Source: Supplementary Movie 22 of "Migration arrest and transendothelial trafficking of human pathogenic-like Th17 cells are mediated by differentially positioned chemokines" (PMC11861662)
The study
The authors sort human blood CD4+ T cells into subgroups by their surface chemokine receptors CCR6 and CCR2, perfuse them over cultured human endothelial cells in a flow chamber, and test what individual chemokine receptors do by blocking them.

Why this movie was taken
It is a drug-treated sample from the CXCR3 experiment. Memory T cells with low CCR6 and no CCR2, from a healthy donor, were pre-incubated for 30 min with AMG 487 (10 µM), a CXCR3 antagonist kept in the medium throughout. The monolayer is HUVECs (umbilical vein endothelial cells) activated with TNF-α plus IFN-γ. Single panel, DIC transmitted light, 20× objective; no fluorescent marker. The assay used a shear stress of 0.75 dyne/cm² for 4 min, then 3 dyne/cm² for 16 min, acquired at four frames per second; the file has 99 frames, and its printed clock runs from 0 to about 7 min 8 s. How this clock maps onto the two flow stages is not stated. Scale bar 50 µm.

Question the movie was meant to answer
How do these T cells behave on the activated endothelial layer under flow when CXCR3 is blocked?

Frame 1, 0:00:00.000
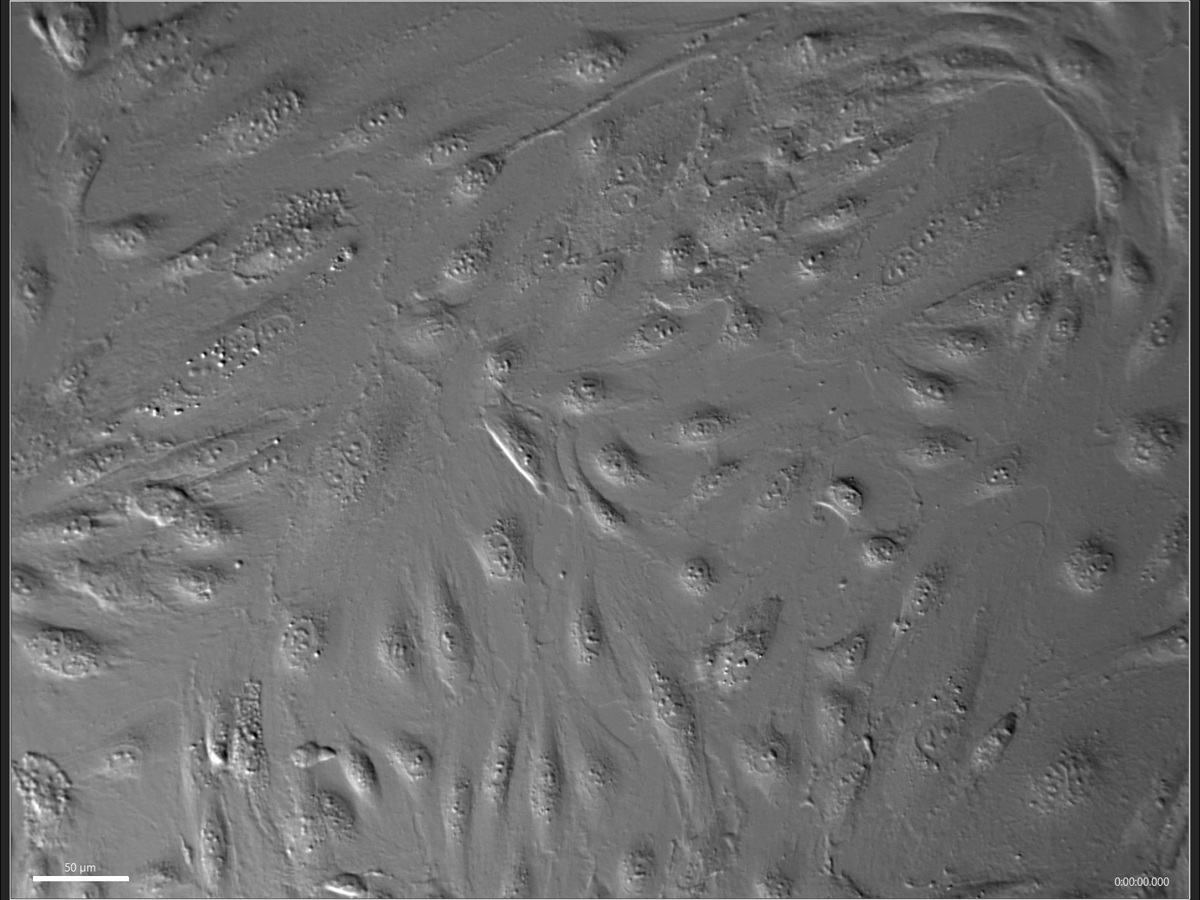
The endothelial layer is ready to capture T cells, but I see no convincing T cell on it yet. The HUVECs form a nearly continuous sheet of spread, spindle-to-polygonal cells, with oval nuclei, prominent nucleoli and granular, organelle-rich cytoplasm around them; overlapping borders and ridges mark where neighbours meet. A lymphocyte would be a compact body of roughly 7–10 µm, and the few smaller specks are more likely debris. One or two refractile bodies beside endothelial cells are ambiguous and could be retracting endothelium.

In other work, TNF-α induces E-selectin, VCAM-1 and ICAM-1, while IFN-γ together with TNF-α drives the CXCR3 ligands CXCL9, CXCL10 and CXCL11. Selectins and VCAM-1 slow a flowing T cell; chemokine held on the endothelial surface then signals through Gαi to activate the integrins LFA-1 and VLA-4, so the cell arrests, flattens, crawls and may cross the layer. None of these molecules is visible in DIC.

AMG 487 should remove the CXCR3 input while leaving adhesion molecules and other chemokine receptors available. The test is which step fails: rolling cells that never arrest, arrested cells that detach under shear, or attached cells that do not cross. Normal behaviour would suggest that other signals suffice.

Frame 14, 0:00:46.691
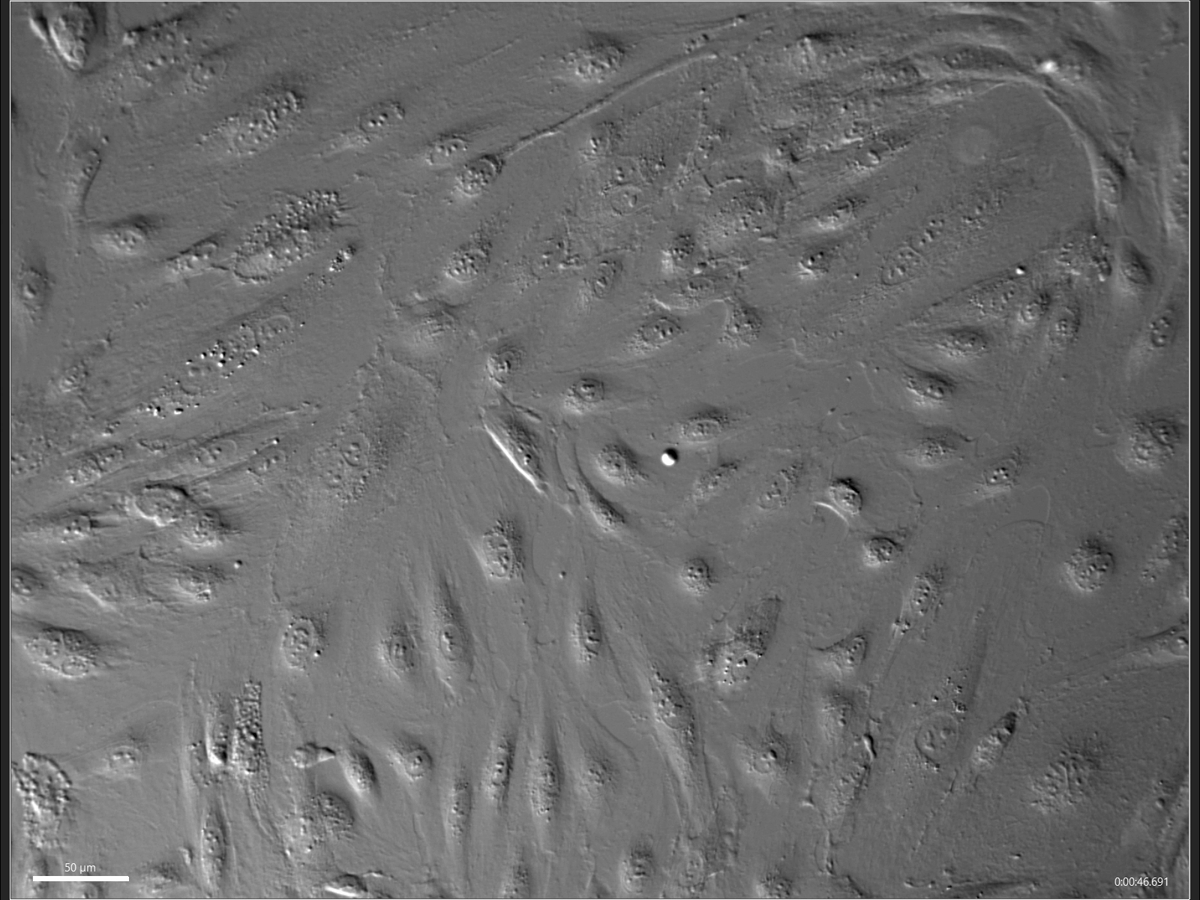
The first T cells are now reaching the endothelium, and they are passing along it rather than stopping. Pale, defocused discs, probably T cells still in the stream, cross from about 0:18. At about 0:32 a compact, highly refractile body about 8–9 µm across, the right size for a lymphocyte, comes into focus beside an endothelial nucleus in the centre of the field. In the next sample, 3.6 s later, the one sharply focused T cell lies about 185 µm away, so it was probably the same cell carried on at roughly 50 µm/s, not a held tether. About four T cells follow at 0:43, and two of these have plausible partners 170–250 µm further along the same line at 46.7 s.

These cells are round, with no visible flattening or leading edge, so integrin-dependent arrest and polarization are not yet evident. Early contact usually depends on selectins and VCAM-1, which AMG 487 should not block. Samples 3.6 s apart cannot separate fast rolling from drifting close to the wall, but they do exclude firm arrest of these first cells. The HUVEC sheet is essentially unchanged.

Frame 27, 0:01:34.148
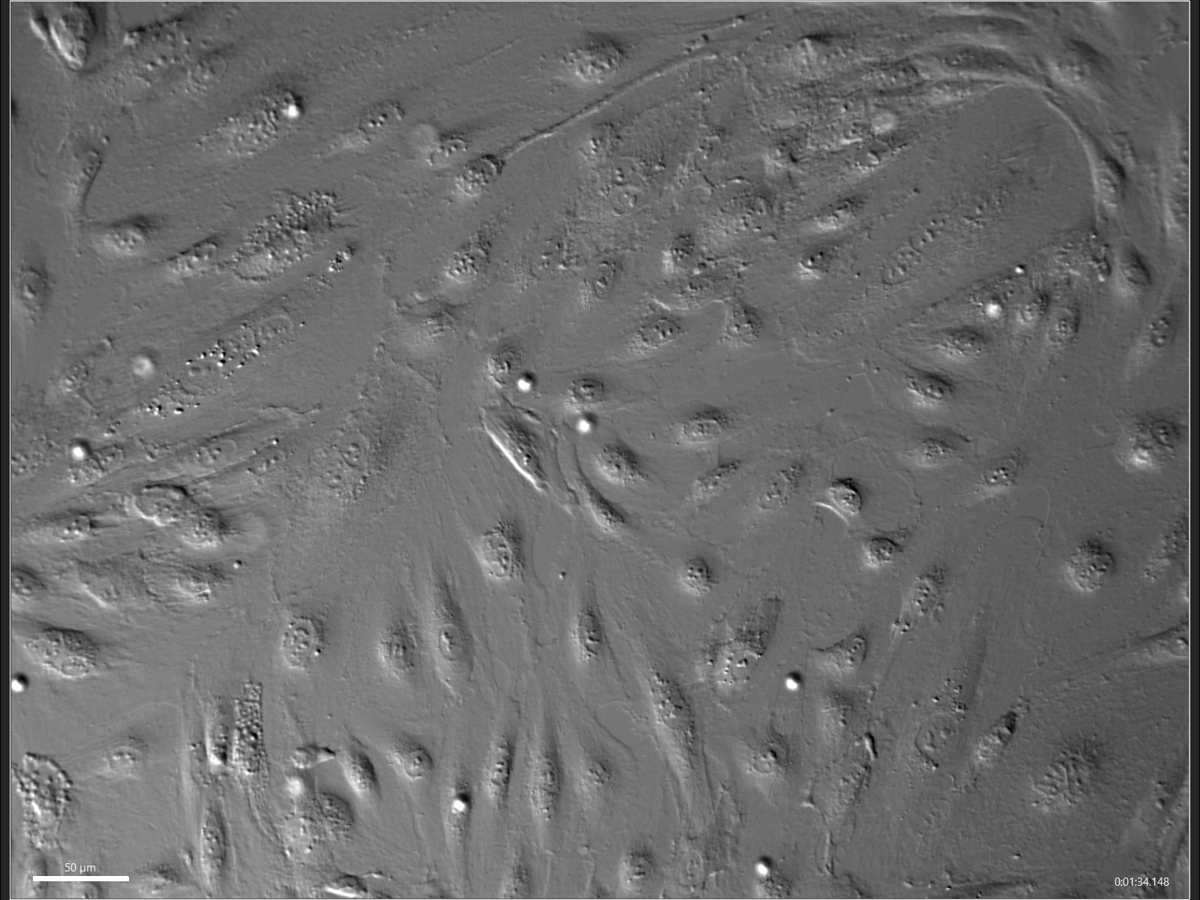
T cells are now travelling over the endothelium in greater numbers, but it is not yet holding any of them. About ten sharply focused round cells lie close to the HUVEC surface, with several paler, defocused ones higher in the stream. None keeps its place between samples, but they are not simply being swapped for new arrivals: in several sample pairs, most of the T cells still in the field can be matched to positions roughly 100–240 µm further along one shared direction 3.7 s later, or about 30–65 µm/s. "Capture is only beginning" in my last note was premature.

That movement suits either selectin- or VCAM-1-dependent rolling or cells drifting along the wall in slow flow. The flow is uneven: at about 1:30 all the visible T cells are drawn out along the same axis, so the stream briefly ran much faster. Having neighbours shift together, then speed up together, favours carriage by the stream over independent rolling, though this is an inference.

None has flattened or polarized, so I see no sign of integrin-mediated arrest. CXCR3 blockade could contribute, but without an untreated comparison, and this early in perfusion, short contact time is just as plausible. The endothelial sheet remains intact and essentially unchanged.

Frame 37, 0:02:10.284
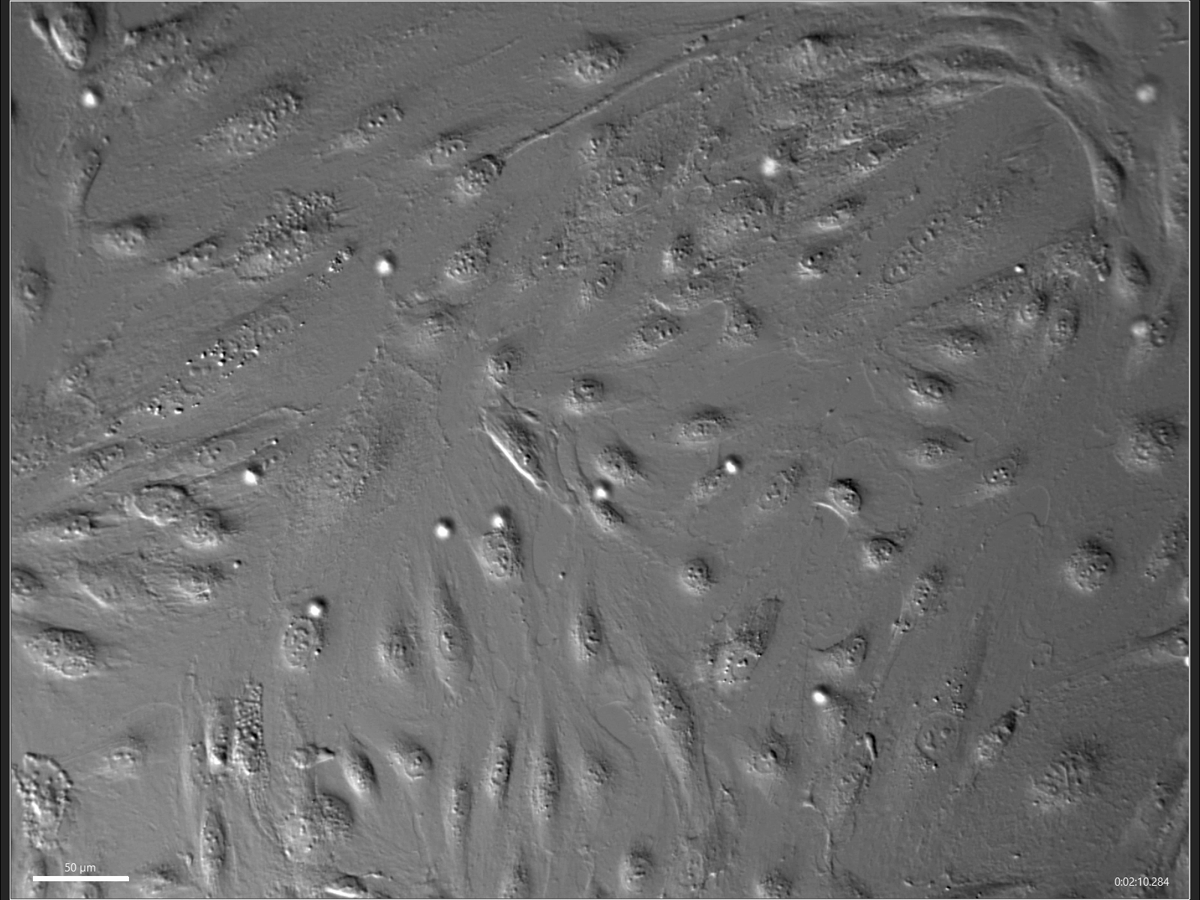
The T cells are still mostly travelling over the endothelium, but one has now been held. About nine to twelve sharply focused T cells lie near the HUVEC surface, and many can be followed downstream along one shared direction for two or three samples, moving about 75–140 µm per sample (20–40 µm/s) around 1:50 and faster around 2:00. At 0.75 dyne/cm², an unattached cell near the wall should move at roughly hundreds of µm/s, so these cells are either rolling or drifting in lulls of an uneven flow.

The exception weakens my earlier statement that none stays. One T cell slows near the downstream margin of the field, stays put from 1:52 to 1:56, slips about 10 µm, probably the same cell, and then remains at the margin through 2:10 while its neighbours stream past. It is now only partly in view, so its shape cannot be judged. Holding for about 10–18 s against moving neighbours points to real adhesion, probably through VLA-4/VCAM-1 or LFA-1/ICAM-1, which must have been possible here despite the CXCR3 antagonist.

No fully visible T cell has flattened or polarized. The endothelial sheet is unchanged.

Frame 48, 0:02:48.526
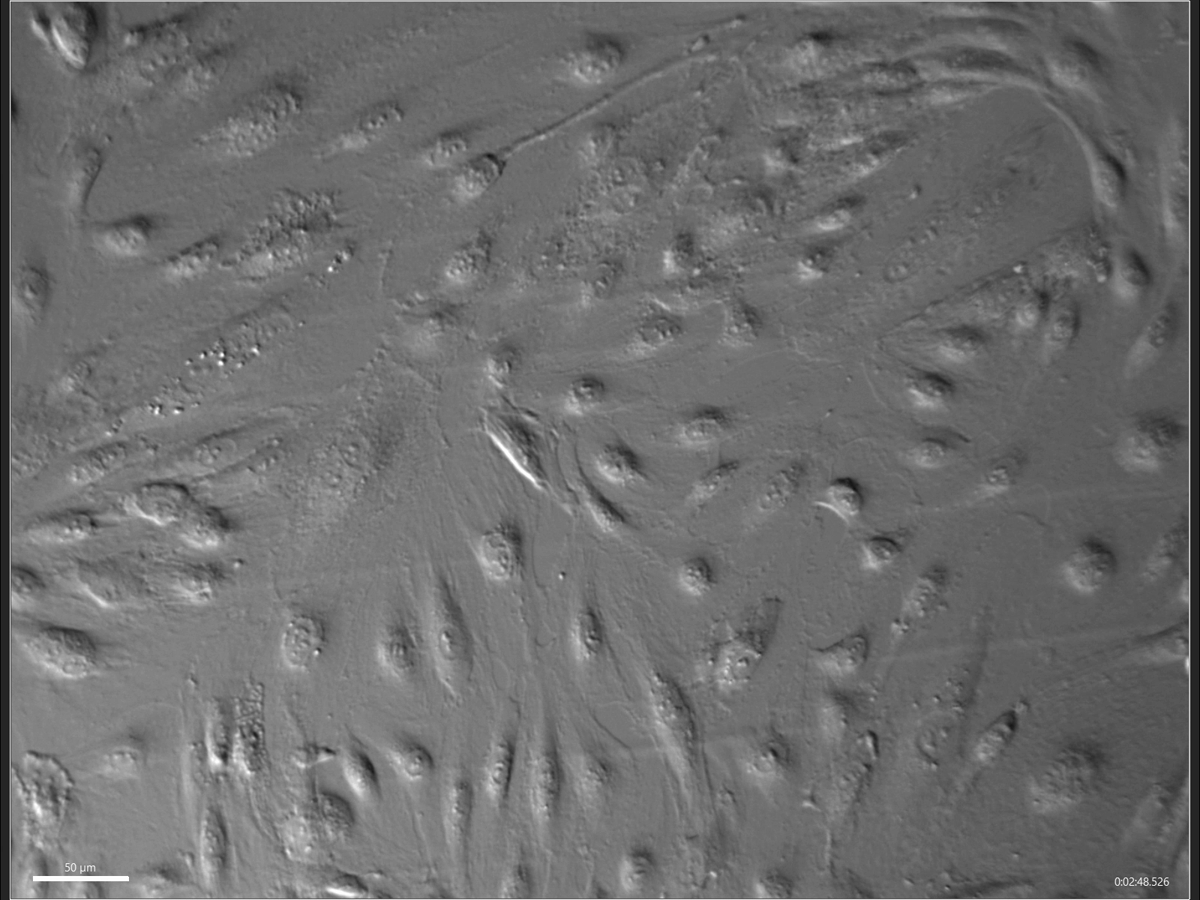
Flow over the endothelium has just increased sharply, and nearly every T cell has been swept out of sight, but one still holds. Until seconds before 2:48, about six to thirteen round, sharply focused T cells were in view, many of them moving roughly 120–210 µm per sample along the shared direction. Now only long, faint, nearly parallel streaks, about 65–150 µm in length, cross the field along that same axis, as expected of T cells moving too fast to be imaged as discs. The endothelium is also softer in focus, consistent with a pressure change in the chamber.

The T cell held at the downstream margin since about 2:00 is still there, partly in view, so it resists a flow that carries off all its neighbours. That fits integrin-supported arrest of this single cell, probably without CXCR3 input, although the drug's effect on this cell is not shown.

This may be the step to 3 dyne/cm² or a brief surge. Either way, the other T cells were at most rolling. Without CXCR3 signalling, integrin activation may have been insufficient for most, but brief contact or scarce ligand would look the same. The HUVEC sheet stays intact.

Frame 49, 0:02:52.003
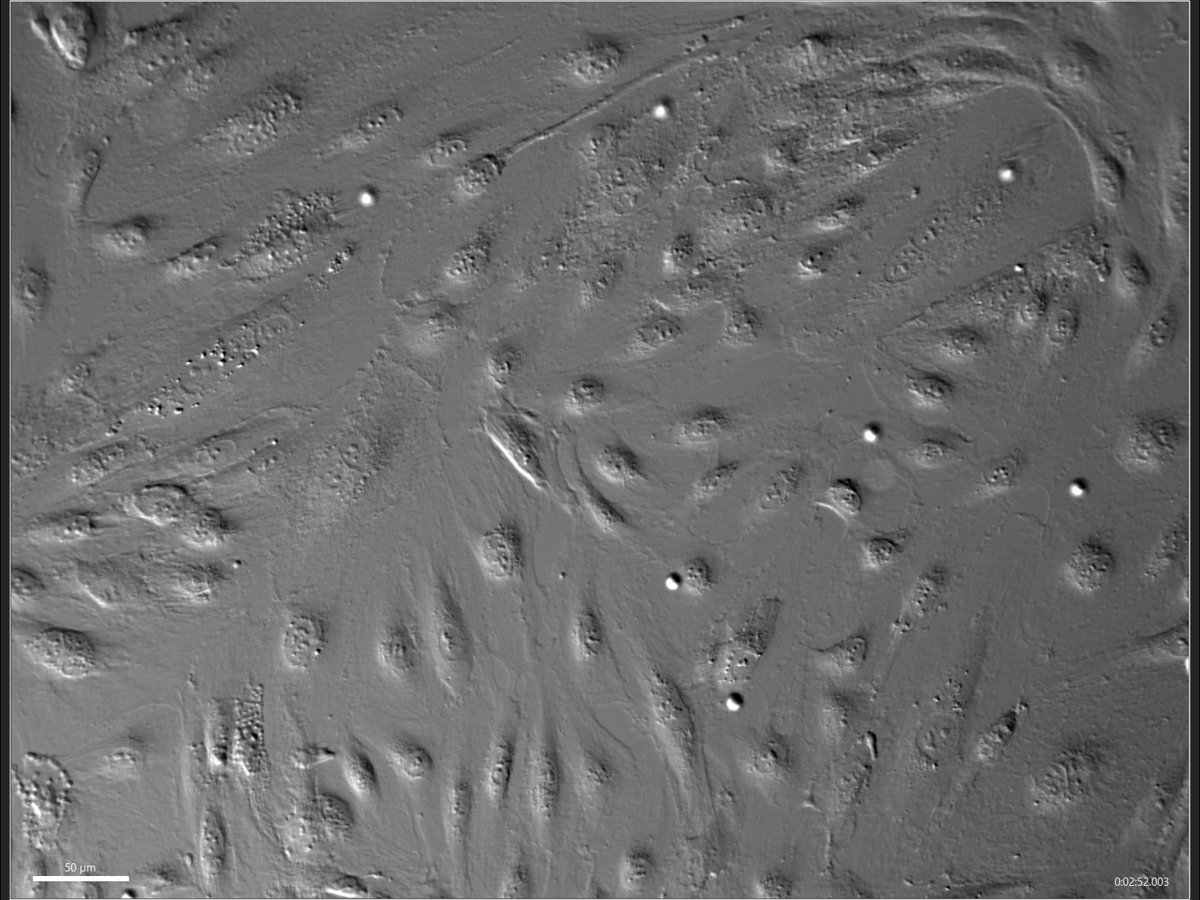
The flow over the endothelium has slowed again, and T cells are back near the HUVEC surface within 3.5 s. About seven sharply focused, round T cells now lie over the layer, where at 2:48 only the one at the downstream margin could be recognized. The streaks are gone, and the granular endothelial cytoplasm is crisp again, as expected if a pressure disturbance had passed. A pale disc above the layer, next to one T cell, is probably a cell still in the stream; that it is not smeared suggests slow flow.

The streaks therefore marked a brief surge, perhaps from the pump or supply, rather than a sustained step to 3 dyne/cm², so the loss of the other cells says little about resistance to the assay's higher shear.

The T cell at the margin has stayed through the surge, about 50 s after it reached that spot, and its visible edge now looks drawn out; it may be spreading, but most of it lies outside the field. It is the only T cell with a convincing hold. The seven others are probably fresh arrivals drifting or rolling over the layer, all round and without a leading edge; whether they keep their positions will be the real test of adhesion without CXCR3.

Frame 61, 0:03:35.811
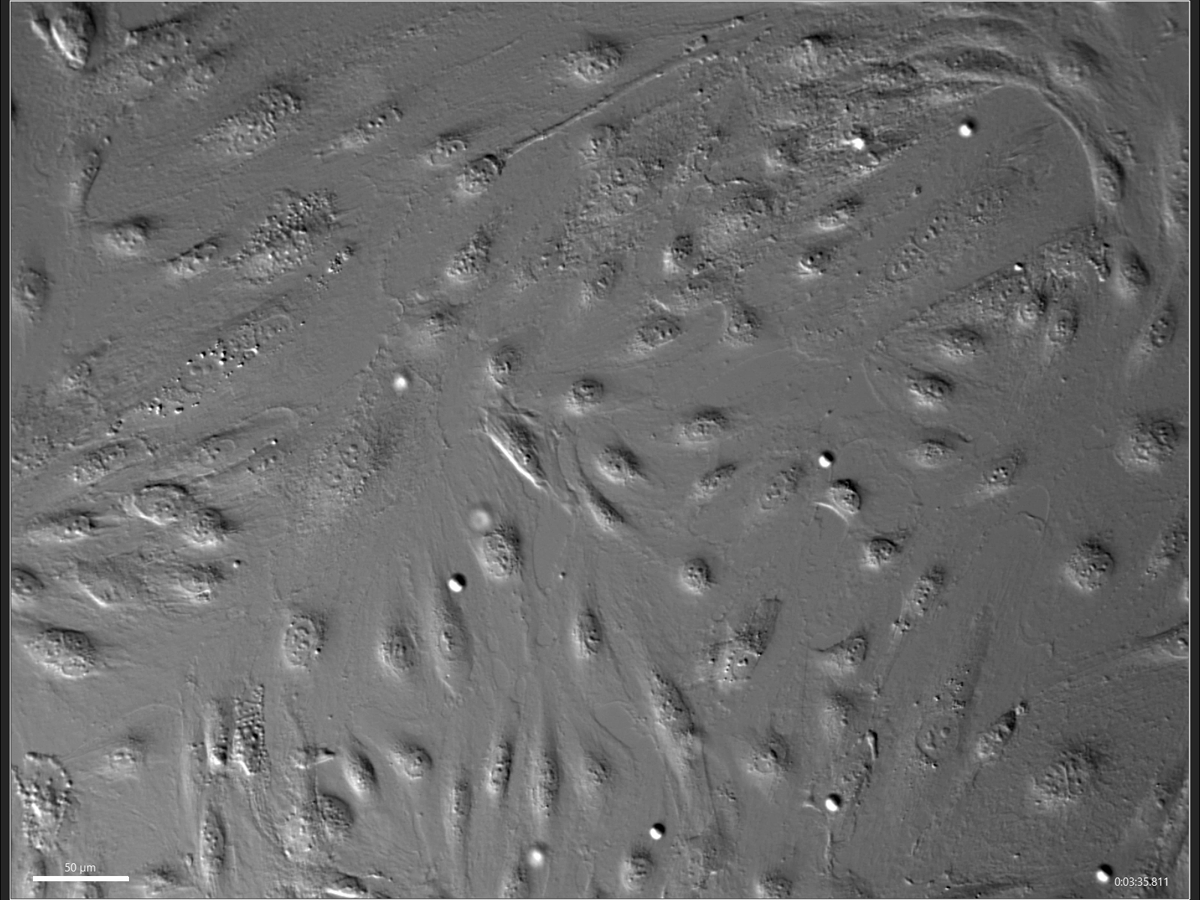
The seven T cells seen at 2:52 fail the holding test: by 2:55 at least five of them can be matched to positions about 105–200 µm further downstream, so they were moving along the endothelium rather than arrested. At 2:59 only a few blurred or smeared T cells cross the layer, so the flow quickened again; my idea of a single surge at 2:48 now looks too simple, and delivery seems pulsed.

Sharply focused T cells then return, from about four to ten or eleven near the HUVECs, and they keep shifting together: between 3:32 and 3:35 six move about 165–215 µm along the shared direction, or roughly 45–60 µm/s. Neighbours that move by similar amounts, and all speed up together, suit cells carried by the stream near the wall, though fast selectin-mediated rolling is not excluded.

The one T cell held at the downstream margin stays partly in view until about 3:10, some 70 s after reaching it, then passes out of the field. It may have crept or rolled on slowly or detached; the view does not show which.

The other T cells stay round. Weak integrin activation without CXCR3 signalling could explain how few arrest, but unsteady flow and short contact could as well. The endothelial sheet is unchanged.

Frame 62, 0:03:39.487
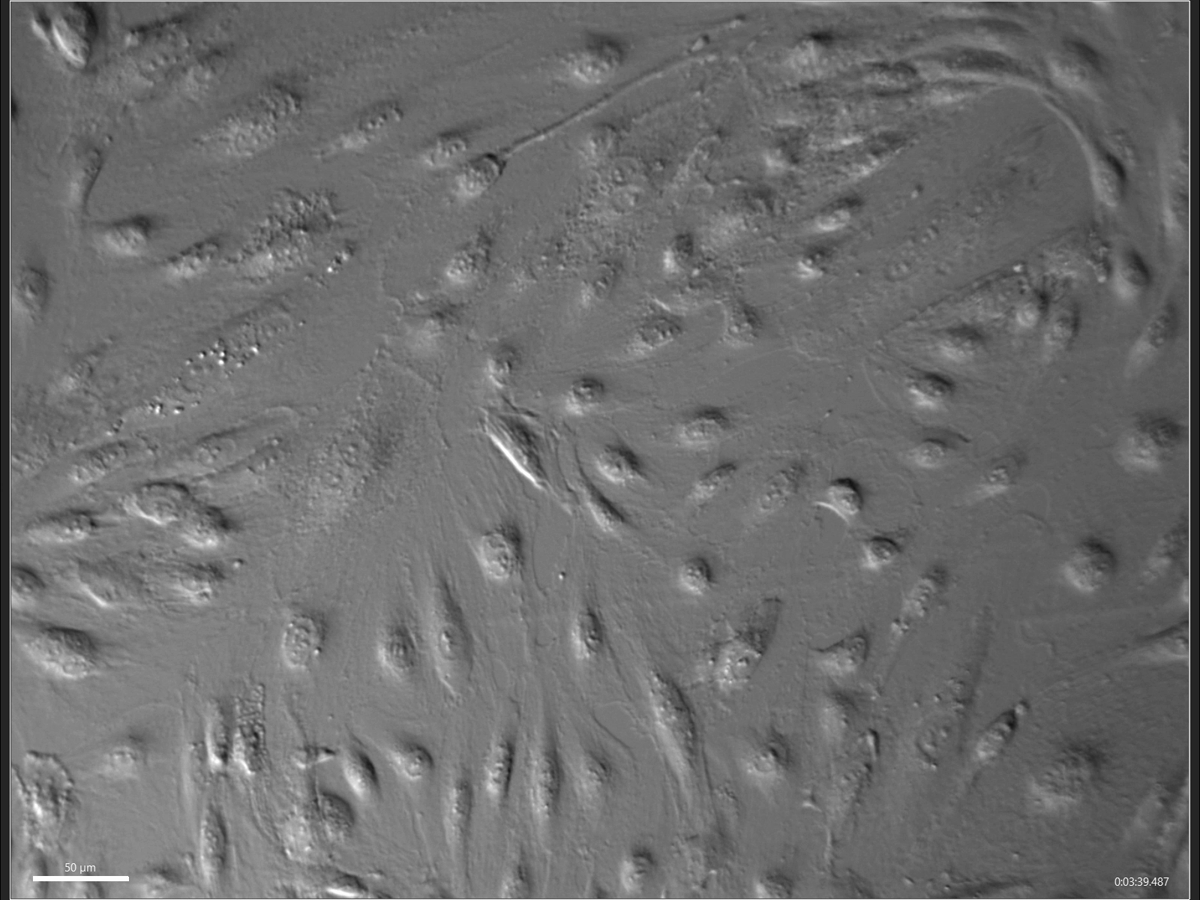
The HUVECs have again lost every recognizable T cell: about ten lay on or just above the layer at 3:35, and none remains as a round body 3.7 s later. Faint streaks lie along the shared direction of travel, and the endothelial cytoplasm and nuclei have softened in focus, as at 2:48, so flow in the chamber has probably jumped again and is carrying the T cells too fast to be imaged as bodies.

None of the ten was firmly arrested, which fits their steady downstream movement just before. In other work, LFA-1- and VLA-4-mediated arrest typically withstands 3 dyne/cm², and the single T cell held at the margin did stay through the surge at 2:48, so a bound cell would probably have remained. Weak integrin activation without CXCR3 fits, but most of these cells may never have been bound.

This is close to the 4 min shear step, but the 2:48 surge reversed within seconds, so only a sustained absence of slow-moving cells would support it. The HUVEC sheet stays intact.

